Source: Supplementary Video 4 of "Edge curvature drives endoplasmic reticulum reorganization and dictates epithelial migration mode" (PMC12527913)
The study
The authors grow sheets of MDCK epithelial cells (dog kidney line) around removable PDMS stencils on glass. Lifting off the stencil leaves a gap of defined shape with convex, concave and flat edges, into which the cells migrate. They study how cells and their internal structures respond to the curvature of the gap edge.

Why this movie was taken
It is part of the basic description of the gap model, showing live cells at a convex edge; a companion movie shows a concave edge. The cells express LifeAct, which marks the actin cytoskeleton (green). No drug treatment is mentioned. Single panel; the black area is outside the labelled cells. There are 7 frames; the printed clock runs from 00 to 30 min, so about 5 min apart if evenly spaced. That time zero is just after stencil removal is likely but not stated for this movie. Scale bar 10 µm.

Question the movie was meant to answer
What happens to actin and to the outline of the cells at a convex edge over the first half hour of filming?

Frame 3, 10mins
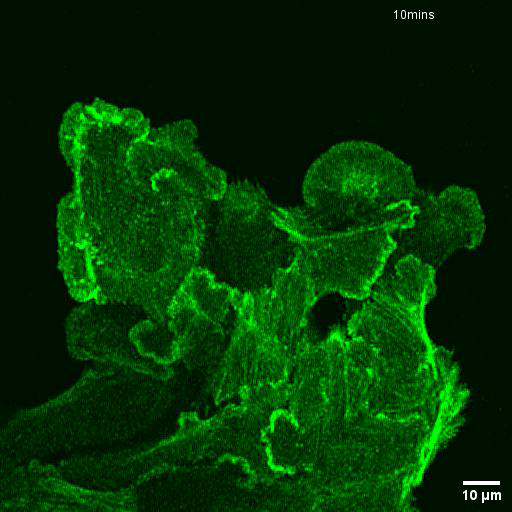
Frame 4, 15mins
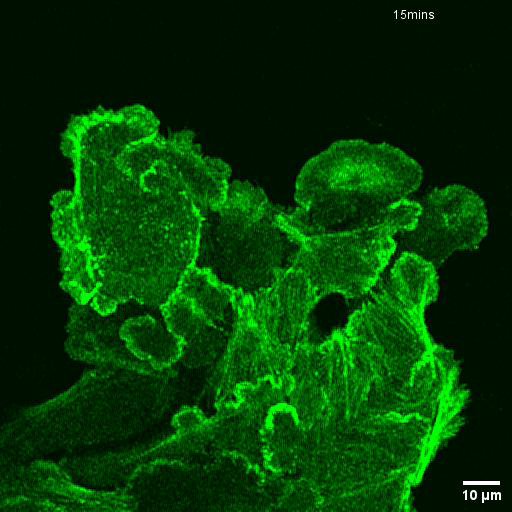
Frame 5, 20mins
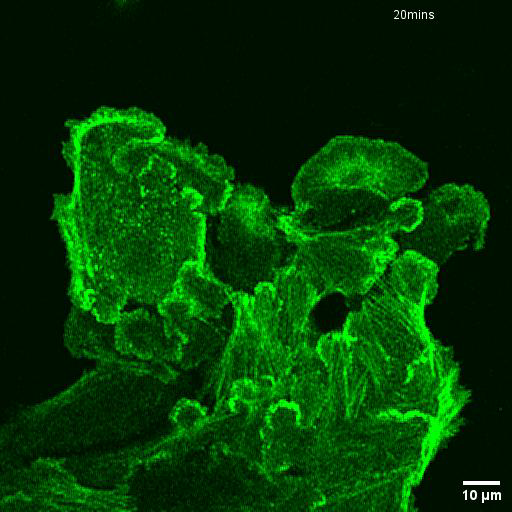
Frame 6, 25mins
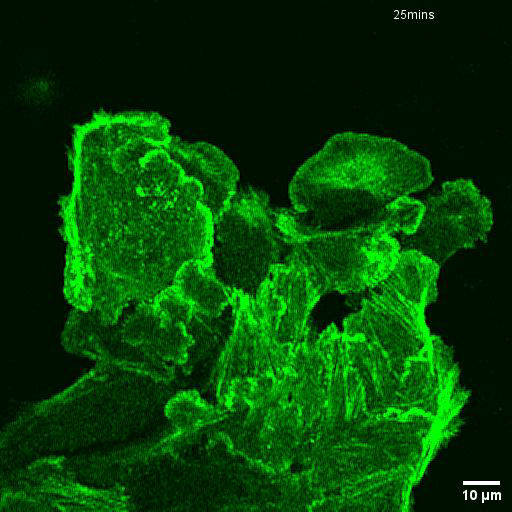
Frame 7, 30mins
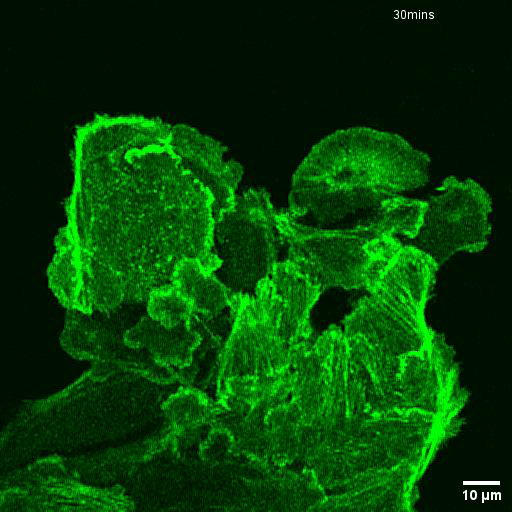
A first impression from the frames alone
The edge switches from cable to lamellipodium, rebuilds a cable farther out, then protrudes past it. Frames: lobes merge and advance at 05-10 min, and the old cable frays at 10-15 min. The protrusions collapse into margin-parallel bundles several µm farther out at 20 min, and a dense meshwork lies there at 25 min. At 30 min a straight bundle stands on that line with a new lamellipodium beyond it. The cycle takes about 20-25 min at one place on one cell. Inference: lamellipodial actin may be recycled into the next cable, making the cable a ratchet that keeps ground rather than only a brake.

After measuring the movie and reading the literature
Cell edge rebuilds its actin cable further forward
On one flank of one kidney epithelial cell beside a fresh gap, a thin protrusion spread past an actin cable, partly pulled back, left a new cable about 3-4 micrometres further out, and protruded again; at the top of the same cell a cable also formed but the edge lost ground.

What cannot be settled comes first. The movie has no myosin, adhesion or photoconverted actin label, and ends as a second protrusion starts, so the cause of the event, the origin of the new filaments and any period are untested. The idea that the cable is a ratchet was testable at one other site, and there it failed.

What is seen is one event on one flank of one cell. When an MDCK sheet is freed at a convex edge, border cells are expected to crawl, while cables mark concave edges. The foremost cell carries both from the start. Between 0 and 10 minutes a lamellipodium grew about 6 µm beyond the lower part of its lateral cable, and the cable broke up in shape, losing signal after 15 minutes. Between 15 and 20 minutes the rim fell back about 2 µm, and margin-parallel bundles appeared inside it. A bundle then stood 3-4 µm outside the old line, and by 30 minutes a fresh lobe extended about 4 µm further. Coherence rose from 0.12 at 15 minutes to 0.56 at 30; the 20 minute value may be inflated by the nearby cell edge.

Did the old cable merely move? In 3 of 6 bands along the flank it stayed in place while the new line stood beside it; two bands are mixed, and in one a single peak drifts outward. The field moved under half a pixel per frame. The full clean sequence holds in 2 of 6 bands, at the lower flank.

Condensation of a retracting lamellipodium is the best reading for this flank, because the bundle lies where the mesh had been. Reuse of the same filaments is inference. The signal budget does not decide it, since the loss is 11-26% depending on the reference, against 12% of area. The new bundle is also continuous with the intact upper cable, from which it could have grown.

At the top edge of the same cell an arc also formed, but the edge fell back 3-4 µm and the arc stayed or moved inward over most of its width. Neither of the two other testable movies shows a full repeat.

The source paper does not describe this; its printed panels of the movie zoom elsewhere. Stepwise advance by lamellipodium, lamellum and new base is known in other cells, and mixed cables and lamellipodia are known at MDCK gaps. What remains is a single example of a border cable replaced further out.

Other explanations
1) Old cable slid or straightened outward. AGAINST: old line stationary beside the new one in 3 of 6 bands. FOR: single drifting peak in rows 222-236, mixed in 238-250; cable goes from tilted to vertical with its upper part fixed at x=77-78. Sole cause 10%; contribution in mid-flank likely.
2) De novo bundle, or extension of the intact upper cable, without lamellipodial reuse. FOR: the new bundle is continuous with the upper cable. AGAINST: mesh already dense there before alignment (2.14 to 2.32 interior units; but 1.60 to 2.09 against the sheet reference, a larger gain that leaves room for new assembly). 30% as main source; not separable here.
3) Folding or ruffling of the lamellipodium seen as a bright line. FOR: curled bright rims elsewhere in the movie. AGAINST: straight and in place for 10 min. 10%.
4) Fading, focus or display. Frame 1 affected; peak positions in frames 2-7 not. Under 5%.

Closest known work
Nearest opened: PMC2535565 (Alexandrova 2008; passages). Same: edge extension as a cycle of lamellipodium protrusion, new adhesions, advance of the lamellum and protrusion from the new base; it cites transverse arcs made by the Arp2/3-dependent route and periodic lamellipodial contractions in spreading epithelial cells. Differs: fibroblasts and melanoma cells, flow and adhesions measured, no thick epithelial border cable. Left as new: only the replacement of such a cable 3-4 µm further out, on 1 flank.
PMC4510701 (opened, passages): MDCK gap edges carry cable and lamellipodia together, lamellipodia where the cable is weaker. No outward rebuilding in passages read.
PMC7810754 (opened, passages): lamellipodia and discontinuous cables coexist in MDCK extrusion; lamellipodia help orient the purse string. Multicellular and different setting.
PMC10482382 (opened, passages): curvature selects cable or crawling; no cycling in passages read. PMC3718327 (opened, passages): stress fibre review, background.
PMC4167701: abstract only, cycles of lamellipodial advance and retraction.
Burnette et al. 2011 on actin arcs in edge advance: recalled lead only; a guessed id was not in the open collection and search did not find it. If memory is right it covers the mechanism proposed here.

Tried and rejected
Drift: steps of 0.4 px or less. Sliding as sole cause: rejected in 3 of 6 bands, not in rows 222-236. General ratchet: against it at the top edge of the same cell. My first reading that flank signal falls faster than area: withdrawn, it depends on the reference. Coherence jump at frame 5: partly open to edge contamination; frame 7 stands. Repeats: none full in 2 testable other movies, by eye. Failed scripts: checks (import), rerun. Nine searches found no paper with an epithelial border cable replaced further out.

